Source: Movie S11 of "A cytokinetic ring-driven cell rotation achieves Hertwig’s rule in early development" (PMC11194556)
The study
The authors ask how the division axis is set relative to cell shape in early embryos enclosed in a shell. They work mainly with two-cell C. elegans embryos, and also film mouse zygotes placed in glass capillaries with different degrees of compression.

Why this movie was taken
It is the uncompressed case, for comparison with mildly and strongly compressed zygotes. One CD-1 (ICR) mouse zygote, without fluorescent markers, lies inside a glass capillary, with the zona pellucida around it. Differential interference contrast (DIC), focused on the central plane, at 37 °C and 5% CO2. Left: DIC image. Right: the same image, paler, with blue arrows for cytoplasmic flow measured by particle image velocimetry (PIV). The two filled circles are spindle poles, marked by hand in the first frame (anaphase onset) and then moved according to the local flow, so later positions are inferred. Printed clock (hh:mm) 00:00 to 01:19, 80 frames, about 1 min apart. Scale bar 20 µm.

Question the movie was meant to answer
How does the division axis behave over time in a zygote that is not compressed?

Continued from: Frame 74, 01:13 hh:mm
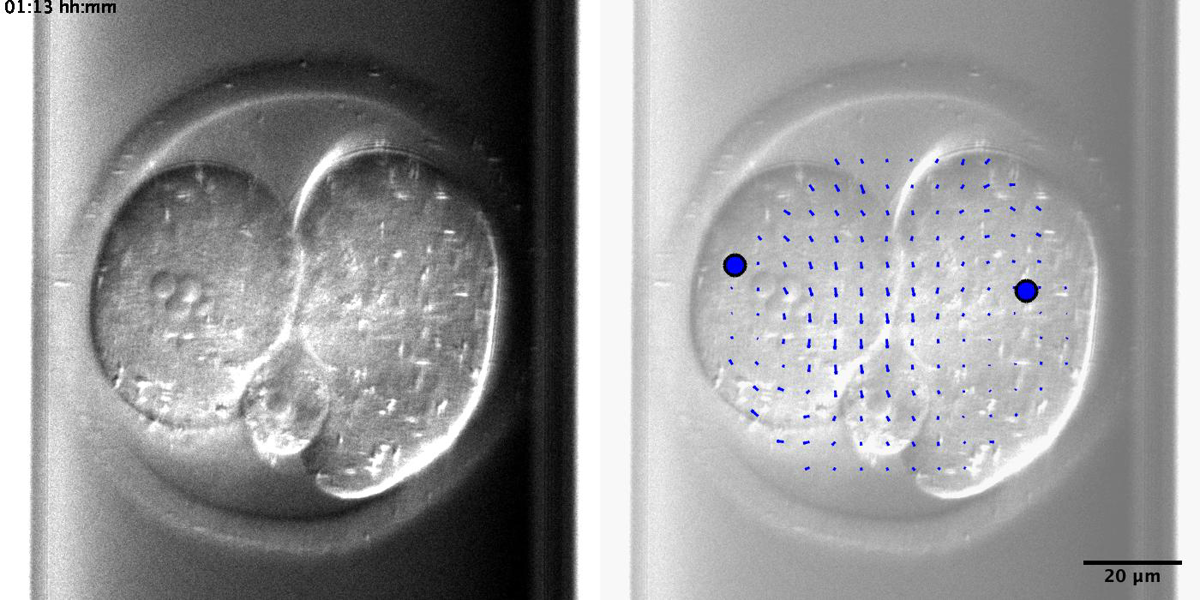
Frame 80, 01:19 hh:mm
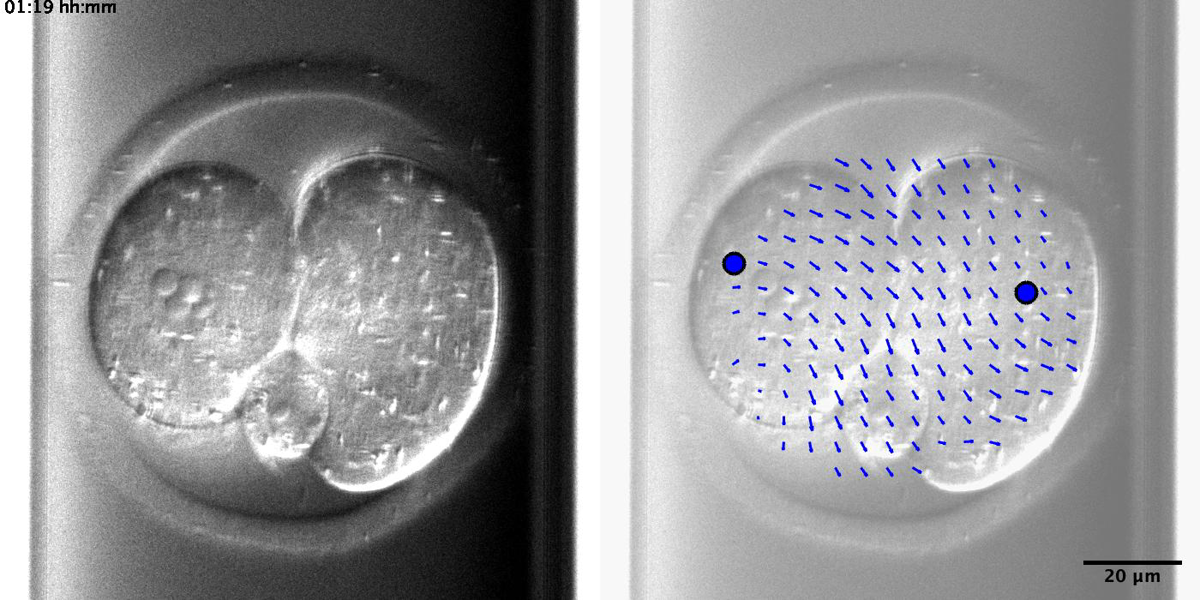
The sister blastomere is still rounding up, more gradually than before: it shortens along the border from about 71 to 69 µm as both ends draw in, probably because its cortex keeps regaining tension. The border is now nearly straight, and the line beside the polar body joins it in a clear three-way junction. This supports the earlier reading that the overlapping sister edge is withdrawing, leaving the polar body wedged between two settled cells.

The four smooth bodies in the first blastomere do not fuse and hardly enlarge further, the best resolved being about 4.3 µm across. Their growth since they appeared and their lasting cluster fit nucleolus precursor bodies in a young nucleus; separate nuclear vesicles and vacuoles remain possible, because no nuclear outline is visible in this plane.

Flow changes direction from minute to minute, and the parallel drift at 01:19 is probably whole-embryo displacement. The inferred poles stay about 60 µm apart and tilt by about 1°. In this uncompressed zygote, the axis present at anaphase onset therefore shifts by only several degrees through furrowing and settling, although the compressed cases are needed to show what shape contributes.

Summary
A mouse zygote divides by using an actomyosin ring, normally positioned by spindle signals, to constrict the cortex between the separating chromosomes. Neither spindle nor myosin is labelled here, so their roles are inferred. At anaphase onset (00:00) the cell is nearly round, with room inside the zona, and it stays so for about 15 minutes. From about 00:15–00:20 it narrows at the equator and lengthens toward the poles, as PIV flow entering from the equator and leaving poleward supports. Concave furrows appear from about 00:26–00:28, ingress on both sides by 00:34, and leave two apparent blastomeres by 00:43; abscission cannot be judged. Both ends reach or approach the zona, so elongation stops near 86 µm. The polar body slides into the furrow mouth, past granules lying just beneath the cell surface. One blastomere extrudes a granule-containing lobe from about 00:36, which withdraws as the cells round up and their border straightens (01:03–01:19). In the other blastomere, smooth bodies appear faintly from about 00:42 and enlarge to about 4 µm, probably nucleolus precursor bodies in a re-forming nucleus.

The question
The axis holds nearly steady. It tilts about 4–5° by 00:23, before distinct furrowing, then drifts slightly back through cleavage and settling, ending about 3° from its start (00:00, 00:23, 00:34, 01:19). For comparison, the same kind of marker turns about 30° over the same 79 minutes in each of the study's two slightly compressed zygotes, so a real turn would be detected. Since later poles are inferred from flow, the visible furrows at 00:34 and the border at 01:03 and 01:19 are useful independent support: both lie roughly perpendicular to the starting axis. The movie answers the question clearly for this zygote in this plane, but only partly for uncompressed zygotes in general. It cannot show tilt in depth, orientation before anaphase, or, on its own, the effect of shape.

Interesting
The polar body slides into the furrow between 00:23 and 00:34, about 6 µm in each half of that time, while granules just beneath the adjoining surface move less than 1 µm along it. Underlying cytoplasm therefore does not carry it, but a thin moving cortex or passive sliding could. Either way its final place partly results from cleavage rather than marking the plane beforehand. I am moderately sure of the sliding and unsure of the cause; surface beads and labelled myosin tracked in three dimensions would separate these.

Up to four smooth bodies persist inward of one inferred pole from about 00:42 to 01:19, growing without fusing. Similar spheres form in both daughters of the study's compressed zygotes, and early mouse nuclei contain compact spherical nucleolus precursor bodies (PMC11065130), so that is the likeliest identity. Separate nuclear vesicles from scattered chromosomes, or vacuoles, are less likely but not excluded; H2B, lamin and nucleophosmin or NPM2 reporters would decide.

The blastomere that extruded the lobe keeps a larger cross-section, about 69 against 54 µm along the border direction at 01:19. Uneven cortical tension could have driven cytoplasm into it, or the focal plane may cut the cells differently. Confidence is low; volumetric imaging with micropipette aspiration would test both.

